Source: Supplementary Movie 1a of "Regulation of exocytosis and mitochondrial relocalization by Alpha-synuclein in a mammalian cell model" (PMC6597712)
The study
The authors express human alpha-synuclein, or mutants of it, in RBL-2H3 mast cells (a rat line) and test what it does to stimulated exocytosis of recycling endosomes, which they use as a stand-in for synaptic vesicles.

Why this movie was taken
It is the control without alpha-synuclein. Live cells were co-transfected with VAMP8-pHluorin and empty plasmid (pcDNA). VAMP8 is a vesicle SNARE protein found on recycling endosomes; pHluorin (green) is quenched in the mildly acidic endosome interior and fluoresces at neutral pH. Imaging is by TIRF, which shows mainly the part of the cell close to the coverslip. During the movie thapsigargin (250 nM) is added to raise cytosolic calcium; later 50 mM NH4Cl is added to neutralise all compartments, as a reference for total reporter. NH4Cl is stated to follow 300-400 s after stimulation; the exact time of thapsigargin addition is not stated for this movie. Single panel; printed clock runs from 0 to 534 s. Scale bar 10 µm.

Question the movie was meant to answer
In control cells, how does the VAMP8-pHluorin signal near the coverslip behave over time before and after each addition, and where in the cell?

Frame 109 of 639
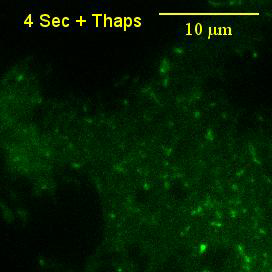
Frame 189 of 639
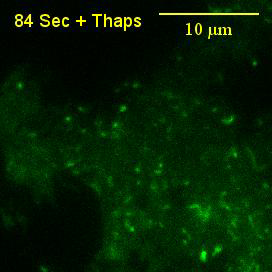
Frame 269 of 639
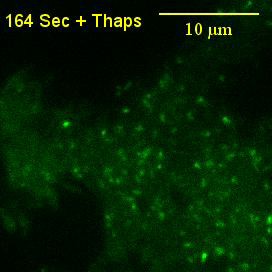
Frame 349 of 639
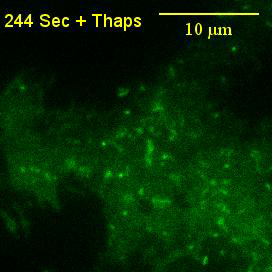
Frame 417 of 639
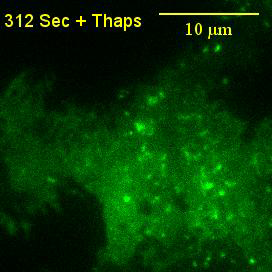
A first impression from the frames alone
The lobe starts brighter than the main footprint, ends dimmer, and stays so although NH4Cl reveals a large VAMP8 pool inside it. Seen: before and just after thapsigargin, the opposite lobe has the stronger diffuse VAMP8 haze. After the 308-340 s wave the main footprint is clearly brighter, and the step across the neck is still visible at 500 s. NH4Cl then saturates the lobe's centre and shows many bodies along the neck, so reporter was present there. Known: a freely diffusing membrane protein should tend to even out over about 10 µm within minutes. Inference: a fixed difference in coverslip contact cannot explain a reversed ranking. The lobe's endosomes may be less competent to fuse, the neck may slow VAMP8 diffusion, retrieval may be faster in the lobe, or the lobe may be a separate cell. Differing release competence within one cell would matter for a study that averages over the field.

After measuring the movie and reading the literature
Uneven vesicle release leaves side lobe dimmer
In one control cell, a burst of vesicle fusion brightened the main body far more than a side lobe, and the lobe then brightened in order from the connecting neck outwards, as if reporter were spreading in, although simple diffusion alone does not fit the timing.

The cause is untested: there is one cell, one burst, and no membrane label, bleaching or calcium image. What can be said is mostly descriptive.

A side lobe joined to the main footprint by a broad neck ends about half as bright as the left and central main footprint. Lobe over main is 0.33-0.35 just after the burst and 0.52-0.53 at the end. Two parts of the first reader's account need correcting. The lobe as a whole did not start brighter: it matched the left and central footprint, and only its lower patch exceeded them. And the ranking had shifted before the burst, to 0.78-0.80.

The lobe also did not stay put. It brightened while the main footprint faded, in order from the neck outwards, with half-rises at 6, 10, 12, 16, 32 and 70 s. That suggests reporter arriving through continuous membrane. The simplest model of this does not fully work. Free diffusion predicts a rise much slower than seen near the neck (38-58 s against 10-12 s), and a shared lobe time course describes the lobe data more closely, with many more parameters. Adding a fixed brightness step at the neck improves the fit most and gives D of 0.3 um2/s, within the range published for synaptobrevin-2, but still rises too late in most bands. A leaky barrier helps the lobe fit, yet predicts slow early rises and fits less well than the step over the whole region. A sealed junction is poorest. At these speeds 16 um would not even out in under 200 s, so a lasting difference needs no barrier.

Why the burst spared the lobe is also inferred. Flash candidates during it numbered 1 in the lobe, 6 in the neck and 126 in main. The paper's dimmed NH4Cl panel shows roughly a dozen lobe bodies and many more in main, so low supply is the simplest reading. Lower competence remains possible: upper-bound release fractions are lower in the lobe, but clipping prevents a decision. The lobe did brighten more than main in frames 196-226.

None of 3 other movies opened repeats the arrangement. The paper shows the dim lobe in Fig. 2a without comment, and its TIRF counts come from one 10 um square, a panel I could not view. The nearest opened paper is PMC4598626; what is left is one cell-scale example. I rate it real, mostly ordinary, and unresolved in mechanism.

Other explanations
1. Partial diffusion barrier at the neck, about 12%. For: stationary step at x60-80 over frames 421-447; in the lobe alone a leaky junction fits better than free diffusion, rms 3.1-3.7 versus 4.8-5.6. Against: those lobe-only fits misfit the neck (rms about 8.1); its best full fit predicts slow rises (78-80, 66-68, 50-52, 32-36, 14 s) whereas the lobe near the neck rises early; a plain intensity step fits better.

2. Lobe brightens by its own small release or contact change, little exchange with main (one or two cells), about 18%; a separate cell specifically about 10%. For: flash candidate in the lobe at frame 437, shared-curve fit, earlier lobe rises at frames 196-226 and 330-372, no membrane marker. Against: order of arrival from the neck and few flashes after 446 (0 of 29 lobe/neck/main candidates >25 in frames 446-520 lie in the lobe or neck).

3. Less fusion-competent lobe endosomes, about 10%, compatible with any of the above. For: low flash rate. Against: few bodies; the lobe brightened more than main in frames 196-226. Release fractions (lobe <=0.19, main <=0.42-0.45) point towards lower lobe release but are upper bounds, with heavier clipping in main, and cannot decide.

4. Faster retrieval in the lobe, <3%: the lobe rises while main falls; the paper's bafilomycin test reports slow endocytosis in confocal data.

5. Bleaching or duplicated frames: rejected. Drift and focus were not separately measured.

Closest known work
Nearest, opened at passages: PMC4598626. Synaptobrevin-2-pHluorin spreads after fusion with D about 0.20-0.35 um2/s, then is confined in boutons. Same: vesicle SNARE-pHluorin leaving release sites. Differs: neurons, micrometres, seconds. Left as new: only the cell-scale case, VAMP8 in 1 mast cell over 10-16 um and minutes.
PMC5525284 (opened): TIRF model of diffusion after single fusions, TfR and Langerin; no cell-scale gradient.
PMC6533288 (opened at passages): argues for limited diffusion of exocytosed pHluorin molecules at synapses.
PMC6597712 (source, opened): same movie, no regional analysis.
PMC4133723 (abstract only): RBL calcium oscillations; lead only.

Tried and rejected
First diffusion script printed nothing; a check assumed 0.84 s per frame, corrected to 1 s in a check. My earlier claim that free diffusion explains the trace was weakened by checks and withdrawn in that simple form: the full fit is dominated by the neck, and the predicted timing is too slow near the neck. Single-event D not pursued: most flashes largely disperse within one 2 s interval, neighbours contaminate halos. Release normalised to NH4Cl rejected as a competence measure (clipping). Movie 1c: left-middle tile 70 at frames 165-180 versus 17-32 further right; by 270-290 146 versus 187-204 in two of those tiles, so mixing and later local fusion are both possible. Movie 1b: mean 22.6->26.0 before NH4Cl. Literature searches on uneven fusion, barriers and gradients gave no match.

